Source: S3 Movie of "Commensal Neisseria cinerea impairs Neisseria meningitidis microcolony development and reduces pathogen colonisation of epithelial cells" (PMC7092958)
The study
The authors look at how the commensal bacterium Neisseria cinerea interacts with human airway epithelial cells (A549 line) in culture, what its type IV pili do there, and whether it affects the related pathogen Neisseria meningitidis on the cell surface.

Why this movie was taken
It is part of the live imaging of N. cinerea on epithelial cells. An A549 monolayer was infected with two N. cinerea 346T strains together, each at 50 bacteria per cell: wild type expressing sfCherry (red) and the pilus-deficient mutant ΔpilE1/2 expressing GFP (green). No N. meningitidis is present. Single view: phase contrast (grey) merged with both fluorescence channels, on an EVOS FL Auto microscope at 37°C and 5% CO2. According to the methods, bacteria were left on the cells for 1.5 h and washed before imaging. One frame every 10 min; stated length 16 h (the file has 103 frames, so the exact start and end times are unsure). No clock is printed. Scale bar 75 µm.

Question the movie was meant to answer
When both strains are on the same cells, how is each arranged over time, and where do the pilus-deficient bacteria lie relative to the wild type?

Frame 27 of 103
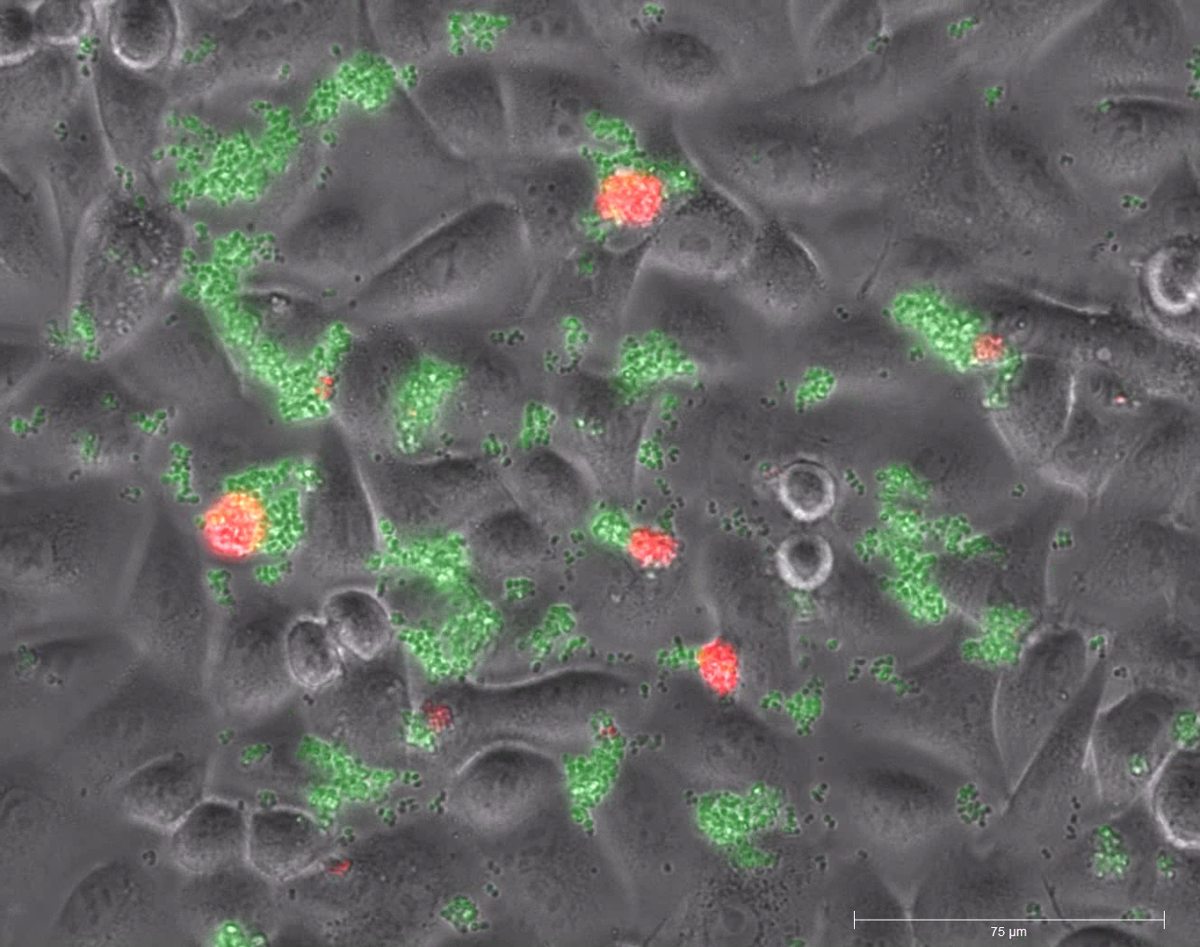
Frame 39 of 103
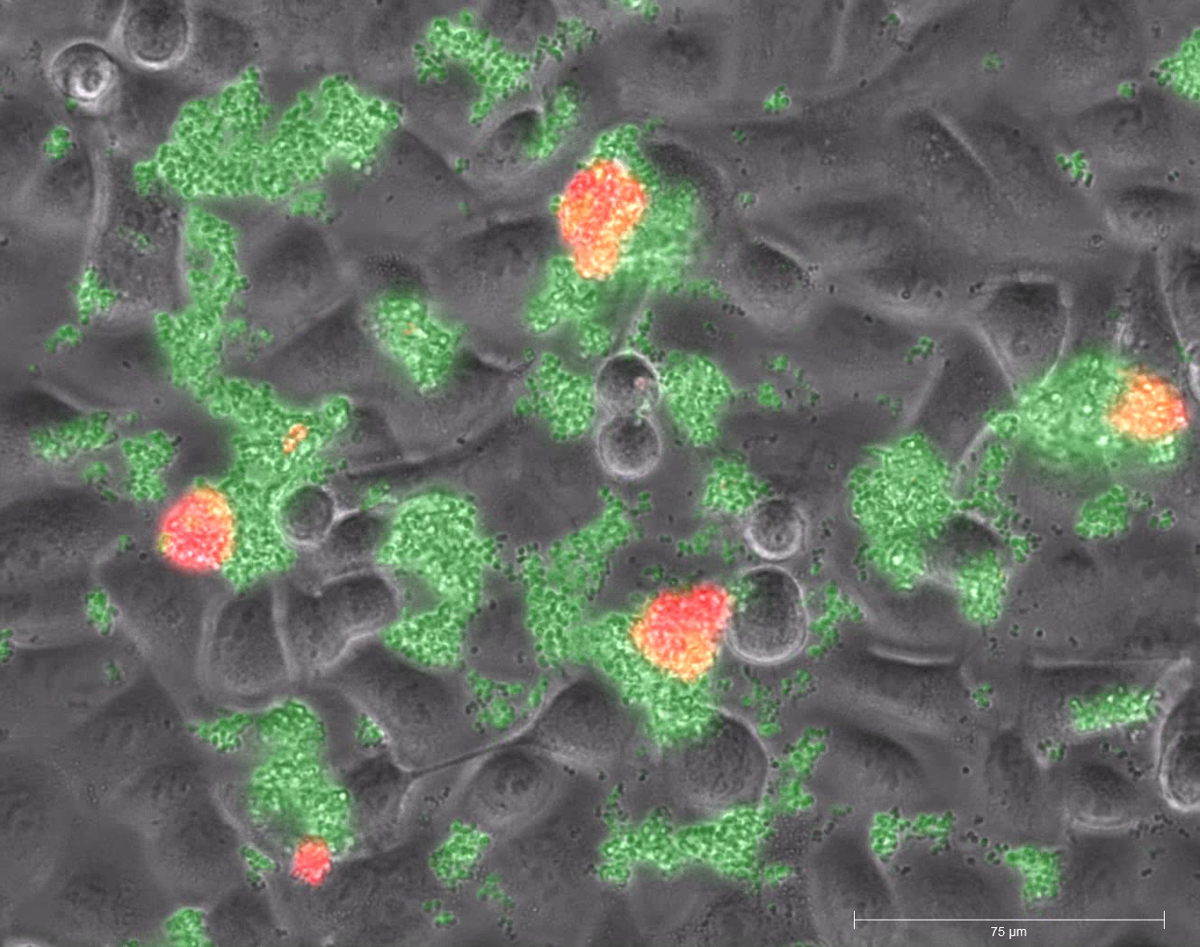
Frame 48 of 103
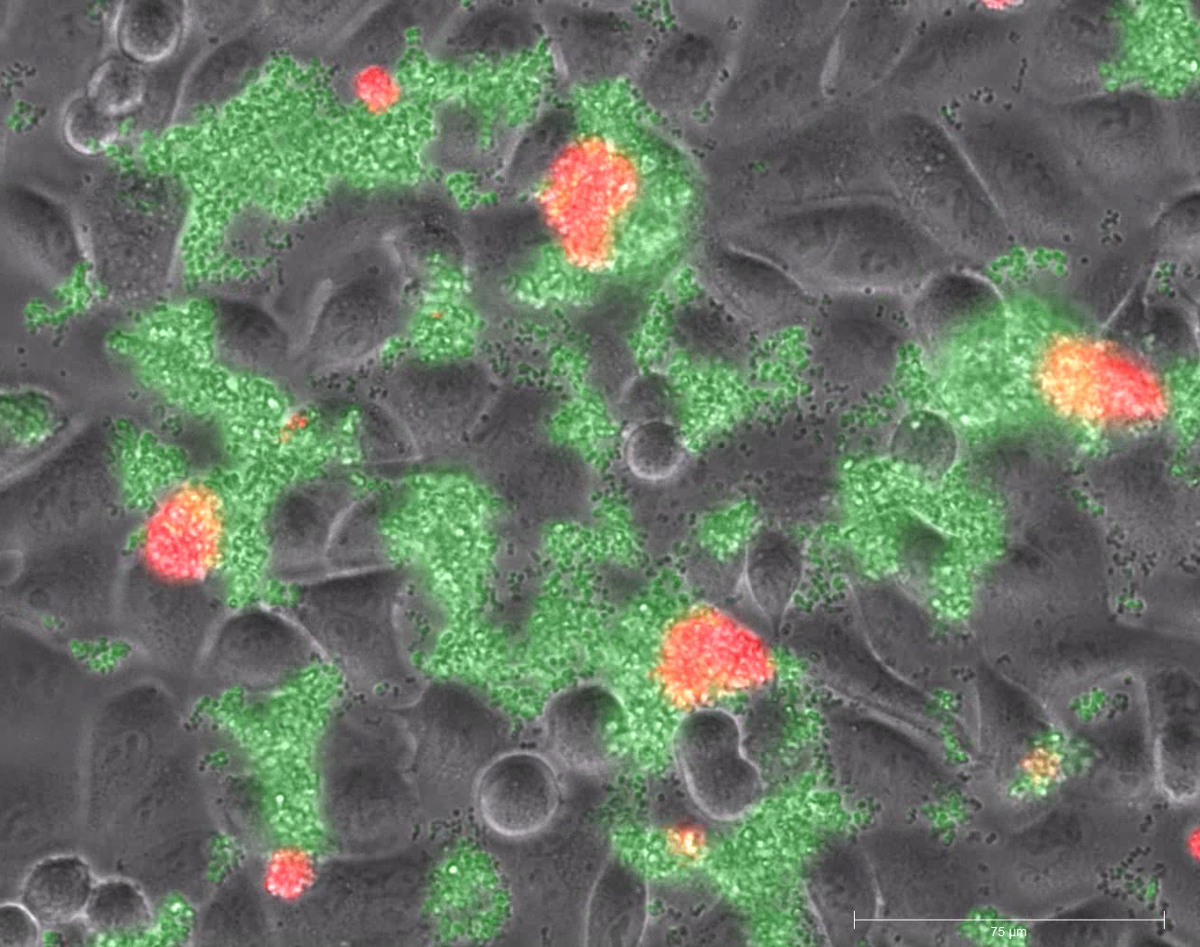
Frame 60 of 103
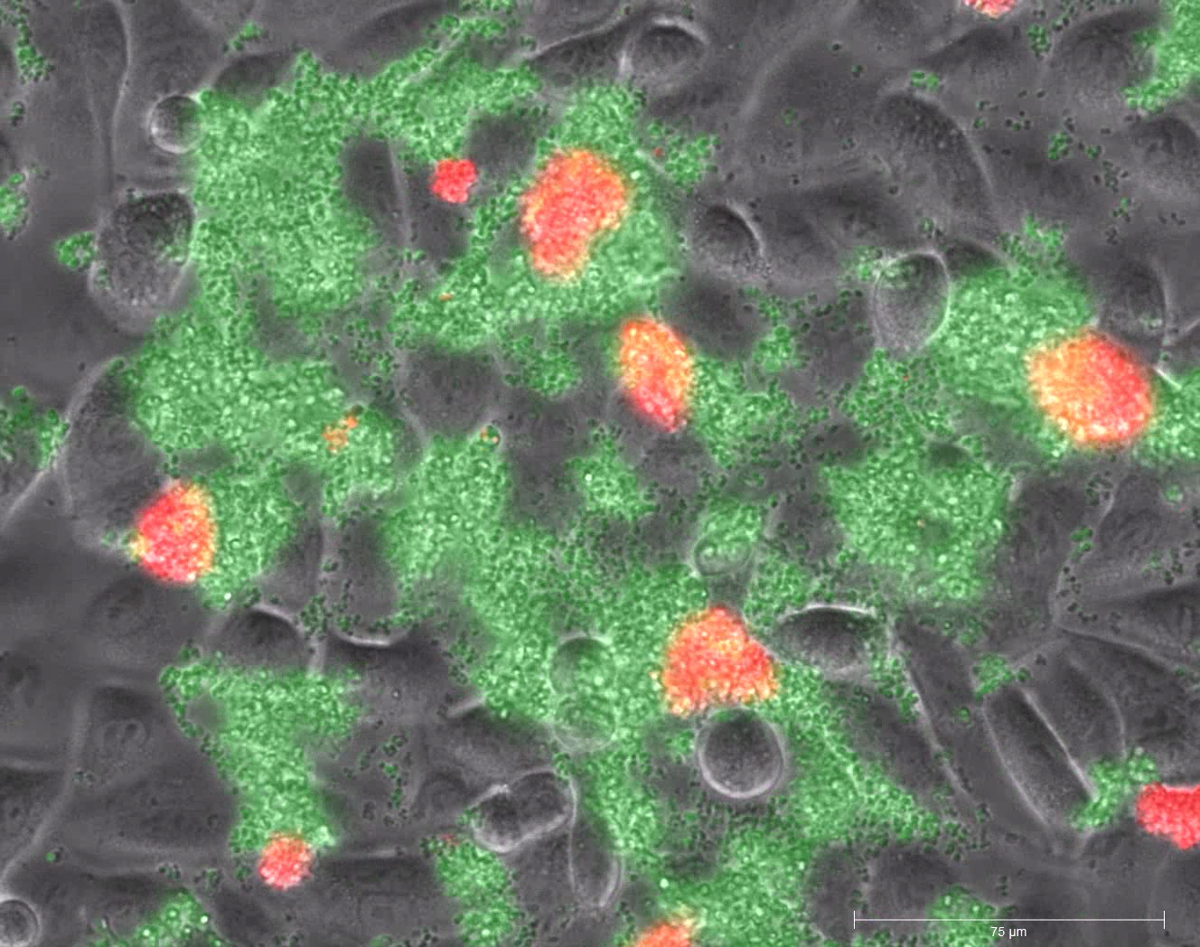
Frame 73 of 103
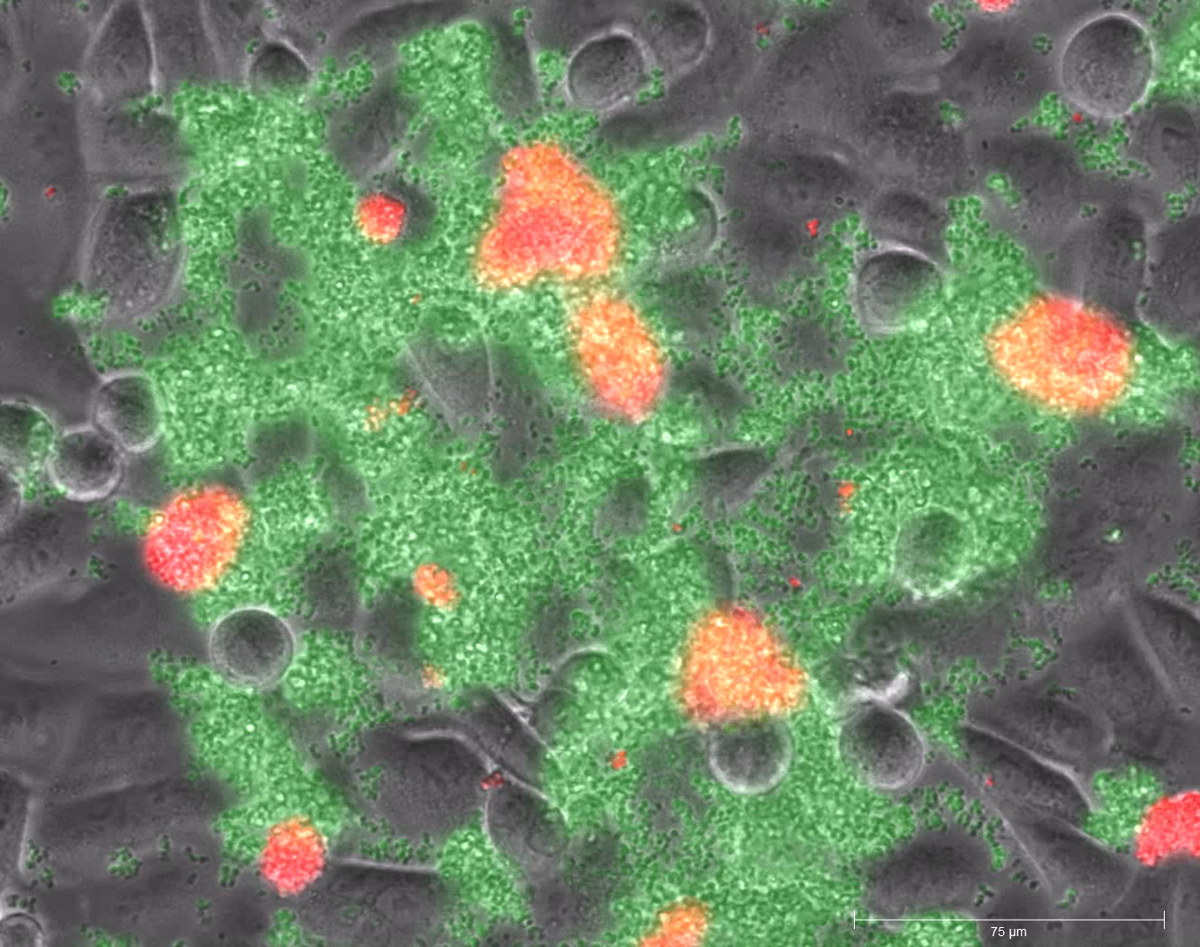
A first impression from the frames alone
A wild-type group embedded in the mutant sheet stays small, loose and stringy for over 14 h instead of forming a compact core. Seen: from about frame 15 this wild-type group touches the mutant band, and from about frame 27 it sits inside it. It never becomes a round, tight aggregate. It is a few µm wide at frame 27, two or three separated bits at frame 53, scattered strands at frames 65-79, and still only roughly 12 µm long with gaps at frame 103. Over the same time nearby cores go from about 15 to about 40 µm. From about frame 82 its end next to a bare host cell becomes denser. It is the clearest place where the strains look interleaved, and the notes do not treat it. Inference: it may be a low-piliation or pilin-variant lineage, or mutants may physically separate wild-type daughters below the number needed to round up. It may also lack captures, if captures supply most core growth. A thin smear of sfCherry cells under the mat could look similar.

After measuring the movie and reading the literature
One wild-type group stayed loose among mutants
One small group of pilus-bearing bacteria surrounded by pilus-less mutants grew for about 13 hours as a loose, gappy patch instead of a tight ball, but most other surrounded groups were compact, so being surrounded is not enough to explain it.

The test that matters came out mostly against a general effect: at the last frame 11 small wild-type groups are enclosed by mutants, and 9 have solidity of at least 0.89. What remains is one clear loose group and a weaker second.

Piliated Neisseria cinerea normally gathers into tight balls on airway cells, and the paper says pilus-less mutants stay outside them. Here one to three red cells touch a mutant band by frame 15 and the mutants grow round them. The group enlarges to about 90 µm² with lobes, gaps and separate bits. Its median solidity at 20-94 µm² is 0.79, and mid-movie it is low at every cutoff tried.

Two corrections. It is not slow in area: 0.17 per hour against 0.18 for a large core, though the core is thicker. And from about frame 79 its end beside a bare host cell becomes a compact knob.

With wild type alone, eleven tracks of this size range had median solidity 0.85-0.97, and a 6 µm² seed became a compact 97 µm² ball in 4.3 h. One group opened for about an hour on a moving cell ridge, then was compacting.

Inside the mutant sheet the evidence is mixed. A second group is loose (0.81), but it reached 37 µm² within about an hour, so cells arrived or came into focus. Against the idea, a 12 µm² group appeared fully enclosed and stayed compact, and two groups of 13 and 28 µm² joined within one frame into a compact 49 µm² one. Pili therefore still work there, and neither enclosure nor small size explains looseness.

The reading I keep, at about 40%, is narrow: cells that divide in place while mutants close round them may be kept apart until a mutant-free side opens. A weakly piliated lineage, widefield blur and host-cell movement all remain possible. The cause is untested: it needs z-stacks, pilin sequence, and few wild-type cells seeded into a mutant lawn. Cell-by-cell mixing cannot be read from the compressed green channel.

The paper does not describe this. Fig 4D shows compact bodies with mutants around them. Its nearest result is that non-piliated N. cinerea reduces meningococcal colony expansion (Fig 8C). Elsewhere pilus-less cells are expelled from piliated colonies, and lactobacilli make meningococcal colonies irregular only when they bind pili.

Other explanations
1. Less piliated or altered-pilin lineage (about 25%). For: neighbouring embedded groups are compact, so this group may itself differ; weak pilin variants of N. gonorrhoeae do not aggregate. Against: it makes a compact knob at the bare edge. No sequence or pilus data.
2. Optical: flat or compact group under or within the mat, blurred in widefield (about 20%). For: orange colour, dim blurred tail; the second loose group appears within an hour. Against: cells and gaps resolved at frames 53-88; cores under the mat stay round (0.96-0.97). No z-stack.
3. Host-cell movement pulls it apart (about 15%). For: in S1 a compact group on a moving ridge opened at frames 51-55 and was compacting at 58. Against: that lasted about an hour.
4. Slow or dead cells: two embedded specks hardly grew (3->4, 4->5 µm² in 5-6 h), but three isolated S1 specks did not grow either. Not evidence about mutants.

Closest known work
Nearest: PMC7092958 (source; passages read). Same strains; Fig 8C shows non-piliated N. cinerea limiting microcolony growth, but of N. meningitidis and as size, not shape. Left as new: one wild-type N. cinerea group that stays loose among mutants.
PMC4625442 (passages read): pilus-less gonococci expelled from piliated colonies on agar; same sorting, opposite minority.
PMC8263058 (passages read): N. cinerea 346T, pilus-less cells move to the colony edge; no trapped piliated groups in the passages read.
PMC11813099 (passages read): weak pilin variants do not aggregate; wild-type gonococcal colonies do not attract pilus-less cells.
PMC12312235 (passages read): Lactobacillus crispatus binds meningococcal pili and makes microcolonies irregular; lactobacilli that did not bind left them undisturbed, which counts against mere crowding.
PMC4565587 (abstract only): gonococci gather into spheres within hours, the normal process.

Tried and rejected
Embedding as a sufficient cause: rejected, most embedded groups are compact. Small size at enclosure as the cause (my first version): not kept, a 12 µm² embedded group is compact. Third embedded group as already 50 µm² and so no counterexample: corrected, it was 13 µm² and compact at frame 75 before joining another. Second loose group as steady growth 10->69 µm²: corrected, most of the rise to 37 µm² came within about an hour. Area-growth defect: rejected. Embedded specks as growth arrest: rejected. Single cutoff artefact: rejected for frames 65-85. Pooled detections (25% against 0%) as independent: not accepted, mostly repeat views of one or two groups.

